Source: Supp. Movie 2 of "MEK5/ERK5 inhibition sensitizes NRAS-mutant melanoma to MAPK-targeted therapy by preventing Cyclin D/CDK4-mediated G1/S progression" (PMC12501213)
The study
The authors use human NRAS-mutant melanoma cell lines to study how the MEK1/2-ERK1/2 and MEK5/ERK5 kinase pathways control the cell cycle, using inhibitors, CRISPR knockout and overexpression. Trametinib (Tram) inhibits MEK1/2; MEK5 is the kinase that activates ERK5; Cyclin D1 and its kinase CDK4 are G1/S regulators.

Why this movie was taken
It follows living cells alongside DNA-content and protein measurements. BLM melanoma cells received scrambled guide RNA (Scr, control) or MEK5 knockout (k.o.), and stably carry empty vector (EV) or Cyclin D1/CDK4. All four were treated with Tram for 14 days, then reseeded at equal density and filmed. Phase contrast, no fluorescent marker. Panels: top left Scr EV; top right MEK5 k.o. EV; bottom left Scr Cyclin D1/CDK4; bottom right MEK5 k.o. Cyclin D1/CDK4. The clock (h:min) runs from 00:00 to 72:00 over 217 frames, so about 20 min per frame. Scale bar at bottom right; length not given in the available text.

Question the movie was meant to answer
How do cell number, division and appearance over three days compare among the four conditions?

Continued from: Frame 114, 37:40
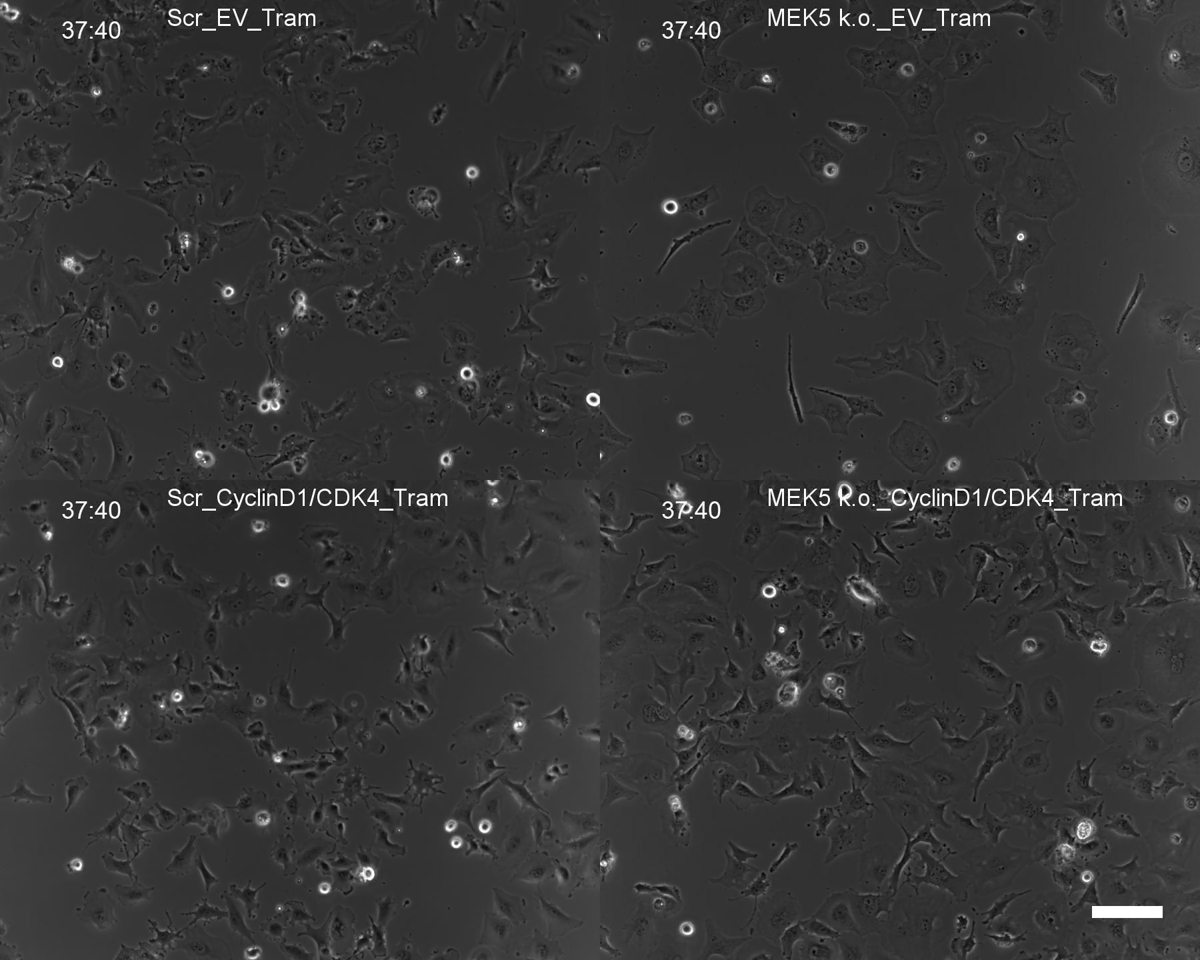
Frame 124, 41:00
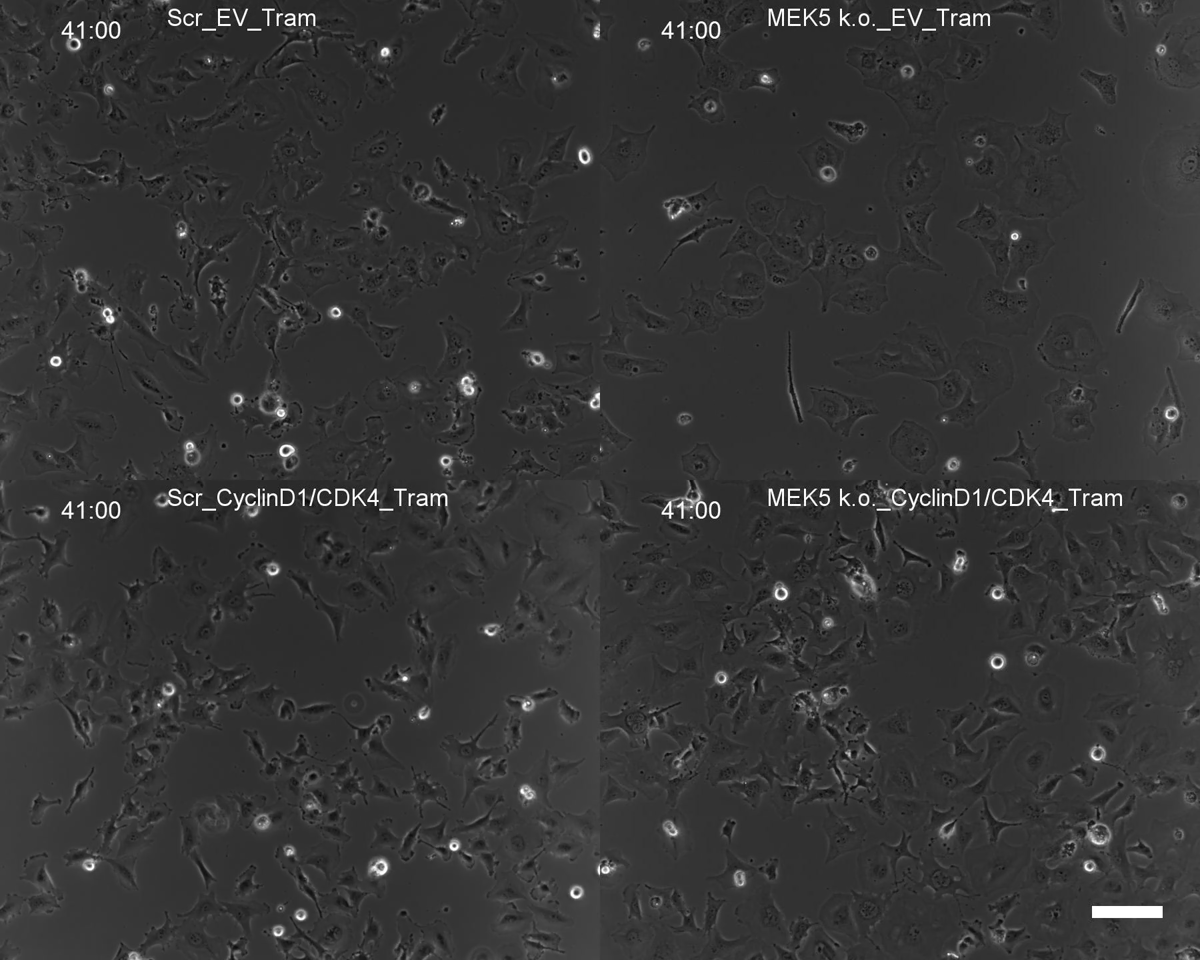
The scrambled empty-vector cells again divide without added Cyclin D1/CDK4, this time two neighbours together. Two spheres at 39:20, one round since at least 37:40, become a chain of about four bodies by 40:00. By 41:00 the lower pair has flattened while the upper pair is still bright. This fits two near-simultaneous cytokineses with different rates of re-adhesion, and the arrest under trametinib remains leaky while MEK5 is present.

The MEK5-knockout empty-vector cells show the opposite outcome. The cell that rounded at 32:00 stays a smooth sphere until 40:00, then breaks into a ragged, lobed body by 41:00, favouring death or failed mitosis after about nine hours. Its broad neighbours barely change.

In the knockout with Cyclin D1/CDK4, several spheres and doublets seen at 40:00 lose brightness by 41:00, leaving small spread cells, so productive cycling continues. Alongside them, refractile bodies collapse into granular rosettes, probably dying cells, and the elongated bright cell remains undivided. Scrambled Cyclin D1/CDK4 cells still round at changing sites, with one doublet flattening after 40:00.

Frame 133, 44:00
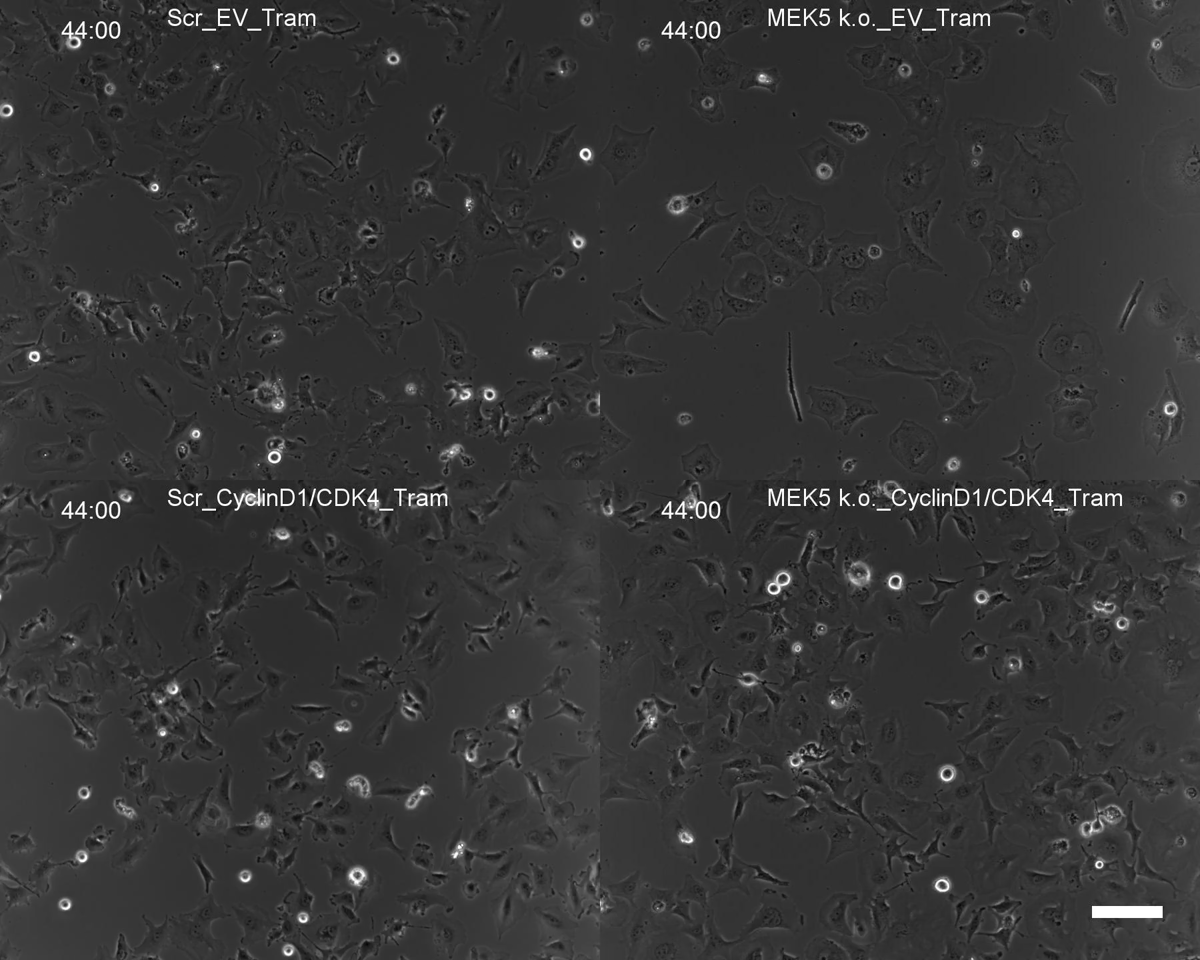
Scrambled cells with Cyclin D1/CDK4 now pass through mitosis almost in step. At least four spheres, close together and mostly formed between 42:40 and 43:20, become paired or constricted bodies by 44:00. That fits anaphase and cytokinesis on a near-normal schedule, so added CDK4 activity supports passage through mitosis as well as entry, although the daughters have not yet flattened.

In the knockout with Cyclin D1/CDK4, a broad cell that rounded at about 33:00 is still a sphere ten hours later. The apparent doublet from 43:20 forms when a spread neighbour rounds against it, so it is not a division. One big, spiky cell contracts into a bright body by 42:00, throws out bulges by 43:00 and is granular by 44:00. Both outcomes fit failed or delayed mitosis, perhaps because enlarged, polyploid cells divide poorly. Smaller cells still pair and re-spread.

The ragged knockout empty-vector body becomes a pale-rimmed sphere with granular contents by 42:00, as a dying cell may swell after blebbing. Its neighbours stay arrested. Scrambled empty-vector cells continue to round and flatten at changing sites.

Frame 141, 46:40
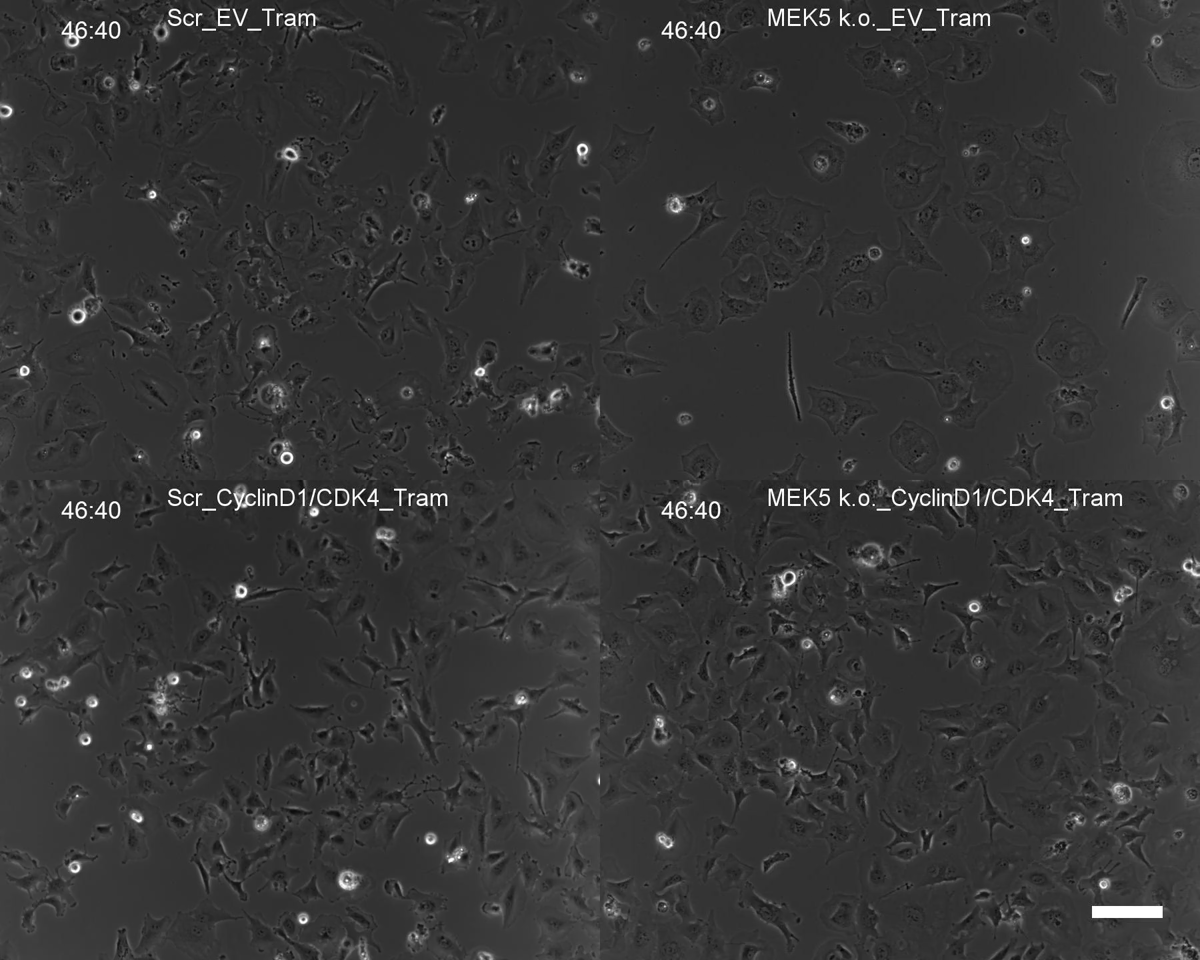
The scrambled Cyclin D1/CDK4 cells complete the near-synchronous mitoses seen at 44:00: most of the paired bodies lose their brightness by 44:20, so the daughters re-adhere quickly. A new sphere at 45:20 becomes a touching pair by 46:20, and more cells round, so mitotic entry continues under trametinib.

In the knockout with Cyclin D1/CDK4, some isolated spheres flatten, consistent with mitotic exit, though daughters are hard to follow. The two cells rounded against each other since 43:20 do not settle: each deforms in turn and one is ragged by 46:40, which fits blebbing during delayed or failed mitosis. The large cell that elongated at 35:40 is now a swollen, granular round body, favouring death.

Scrambled empty-vector cells still cycle: one sphere at 45:00 is constricted at 45:40 and dimmer by 46:20, resembling prompt cytokinesis. MEK5-knockout empty-vector cells again show no daughters. A sphere that has sat on one broad cell since early in the movie loses its refractility and is a pale, granular body by 46:40, without spreading, so loss of membrane integrity is likelier than re-attachment; the broad neighbours remain arrested.

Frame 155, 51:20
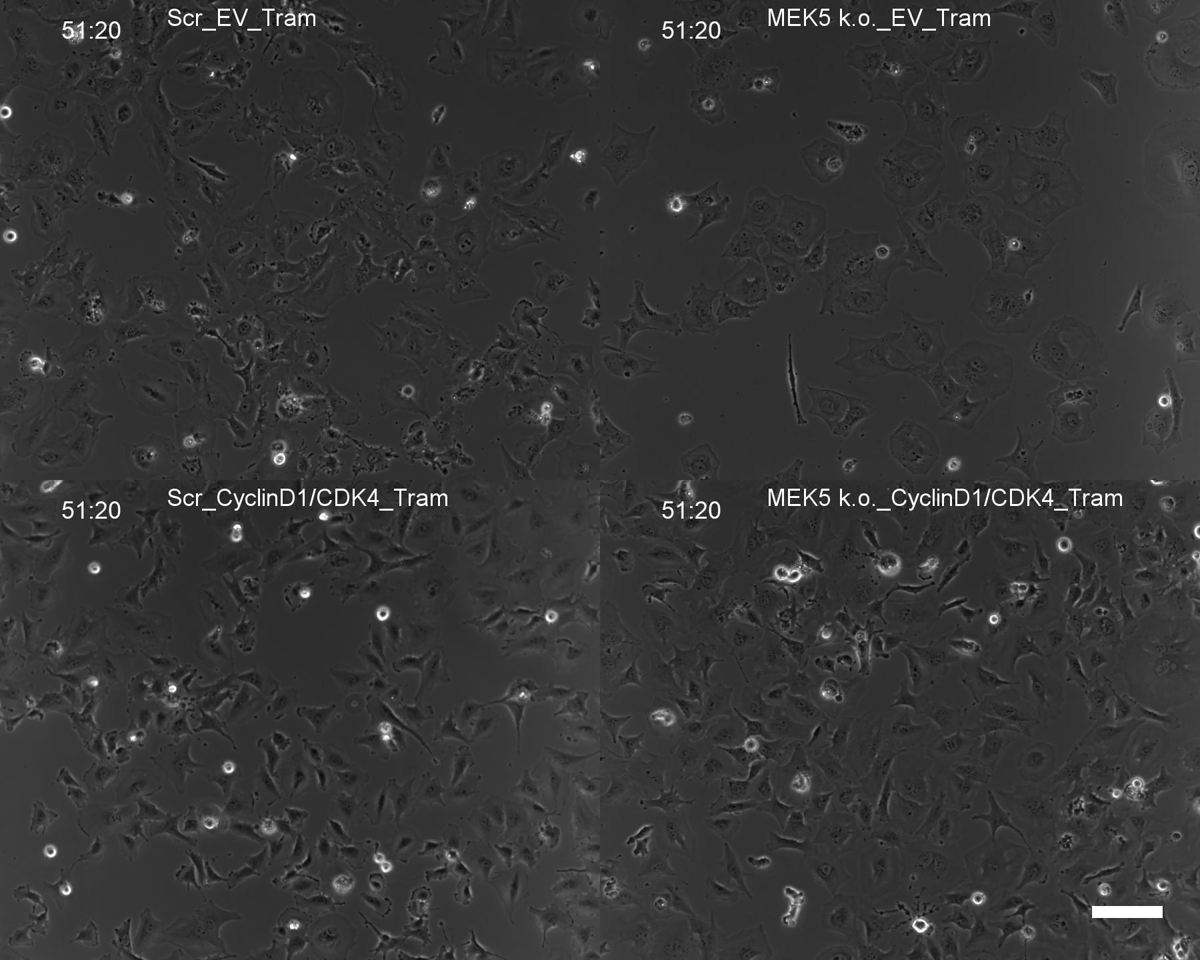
The Cyclin D1/CDK4-expressing scrambled cells keep entering and leaving mitosis in successive waves. Most spheres present at 46:40 have paired, flattened or moved by 48:20, and new ones form elsewhere. One round at 49:00 becomes a doublet by 50:40, and a pair formed by 49:40 has lost its brightness by 51:20. This is roughly a normal mitotic schedule, so boosted CDK4 still bypasses trametinib after two days.

The MEK5-knockout cells with Cyclin D1/CDK4 also keep rounding. A broad cell contracts by 51:00 into a sphere ringed by spikes, probably retraction fibres left at its adhesions as it enters mitosis. Another contracts with vigorous blebbing at 50:20 and stretches into a lobed column by 51:20, which could be anaphase in a blebbing cell or death. The two mutually touching round cells remain refractile; the older has now been round for about eighteen hours, which favours failure.

Scrambled empty-vector cells show fewer bright spheres now; one rounded at 46:00 stays bright for over four hours and dims by 51:00, without traceable daughters. Knockout empty-vector cells mostly hold position. One retracts a long process, so they remodel without visibly dividing.

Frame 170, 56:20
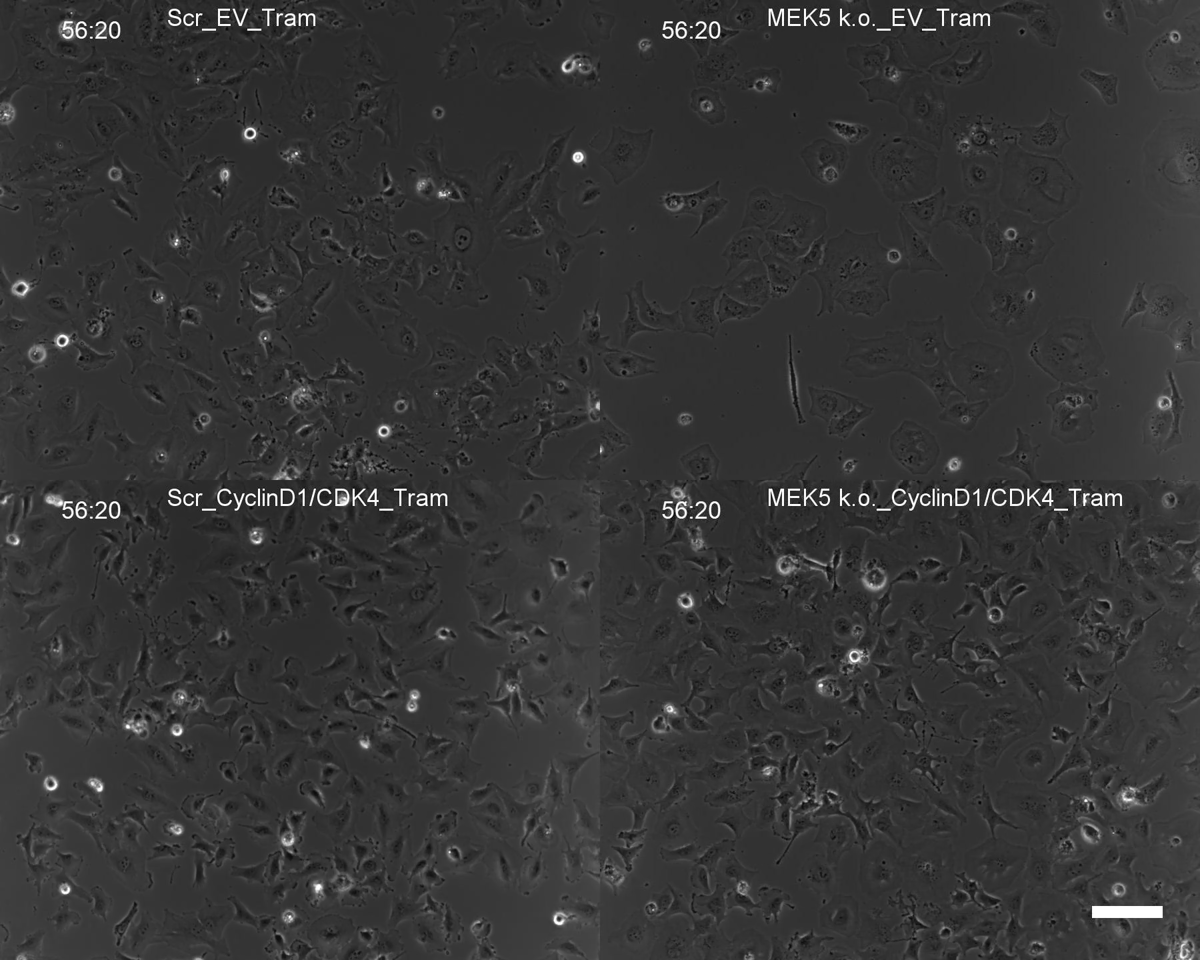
The MEK5-knockout cells with Cyclin D1/CDK4 finish two irregular-looking mitoses. The spike-ringed sphere divides by 52:00 and is two re-spreading cells by 52:40, leaving a halo of retraction fibres where the broad mother cell had adhered. The blebbing column seen at 51:20 resolves into two daughters that spread apart by 53:20–54:00, so strong blebbing at exit need not mean death. Larger bodies stay refractile, so delayed or failed exit persists beside these.

The scrambled Cyclin D1/CDK4 cells still divide promptly under trametinib. One sphere at 51:20 is a pair by 52:00 and no longer bright by 53:00; another, round at 54:00, elongates by 54:40 and flattens by 55:20.

The dip in scrambled empty-vector rounding was temporary: one cell rounds by 54:00 and flattens, while several new spheres are present at 56:20, consistent with continued leaky cycling.

Knockout empty-vector cells still do not divide. The body left by the cell that rounded at 32:00 loses its refractility by 53:40 and remains a granular lump, favouring death. Nearby in the culture, a broad cell slowly withdraws its lamella between 52:00 and 56:20, leaving dark strips around a rounded nucleus; its outcome is open.

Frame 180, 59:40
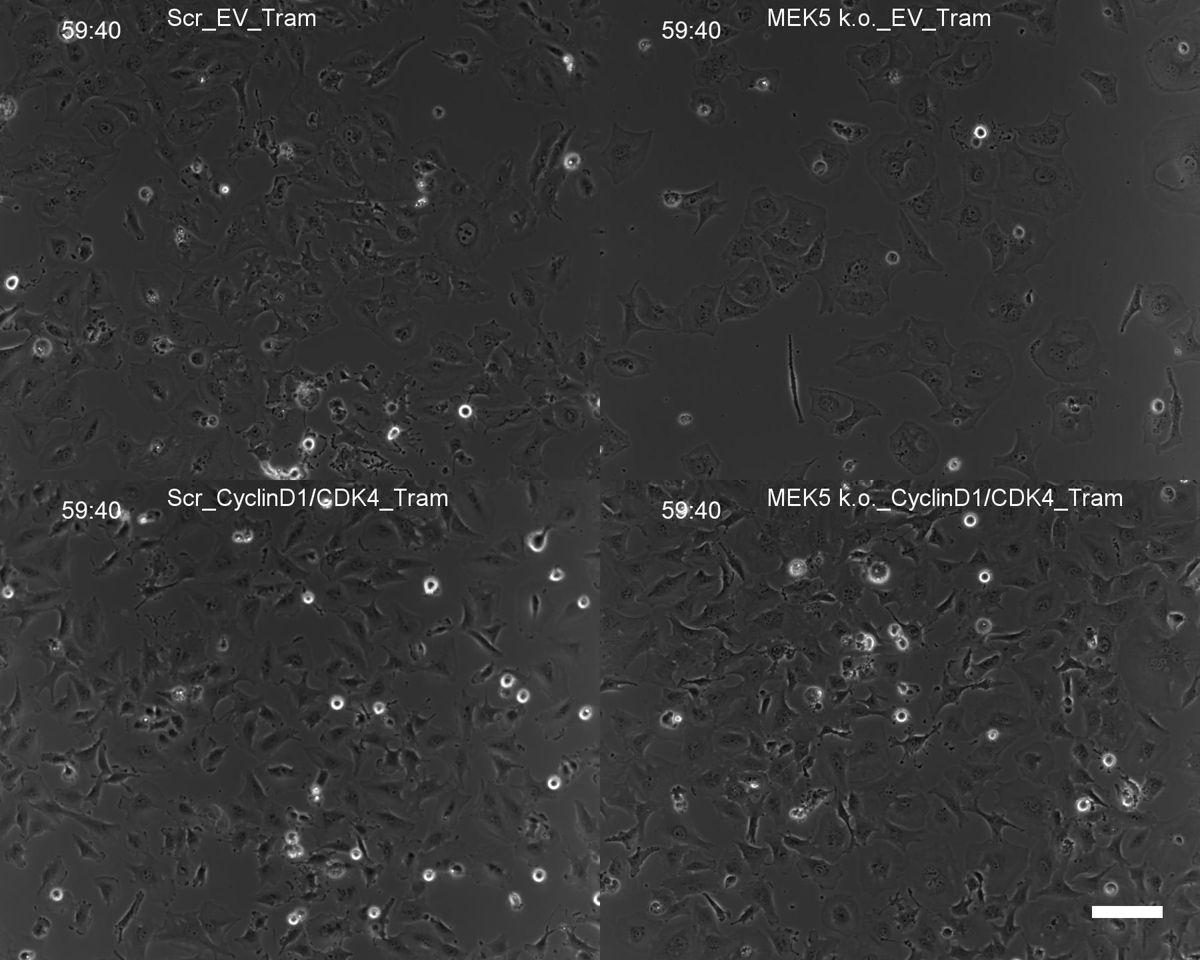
The scrambled Cyclin D1/CDK4 cells enter mitosis in a fresh wave, so late in the movie extra CDK4 activity still overrides the trametinib block. A pair seen at 56:20 has dimmed by 57:00, as expected of re-adhering daughters. Neighbouring spread cells contract into two spheres between 58:40 and 59:00, and more round elsewhere by 59:40; their outcome is still open.

In the knockout with Cyclin D1/CDK4, a sphere present at 58:40 becomes a touching doublet by 59:40, consistent with cytokinesis. Two large bodies stay refractile throughout, so stalled or failed exit continues beside productive division.

Scrambled empty-vector cells also produce a local burst of rounding. One sphere elongates by 59:00, while a cluster there splays by 59:40, probably leaving mitosis, though daughters are not traceable.

The broad knockout empty-vector cell that had been withdrawing its lamella becomes a bright sphere by 57:00, ringed by the strips it left behind, and stays round. It is a second broad cell there to show mitosis-like rounding, but detachment before death would look similar, and no daughters form by 59:40. Its neighbours remain arrested.

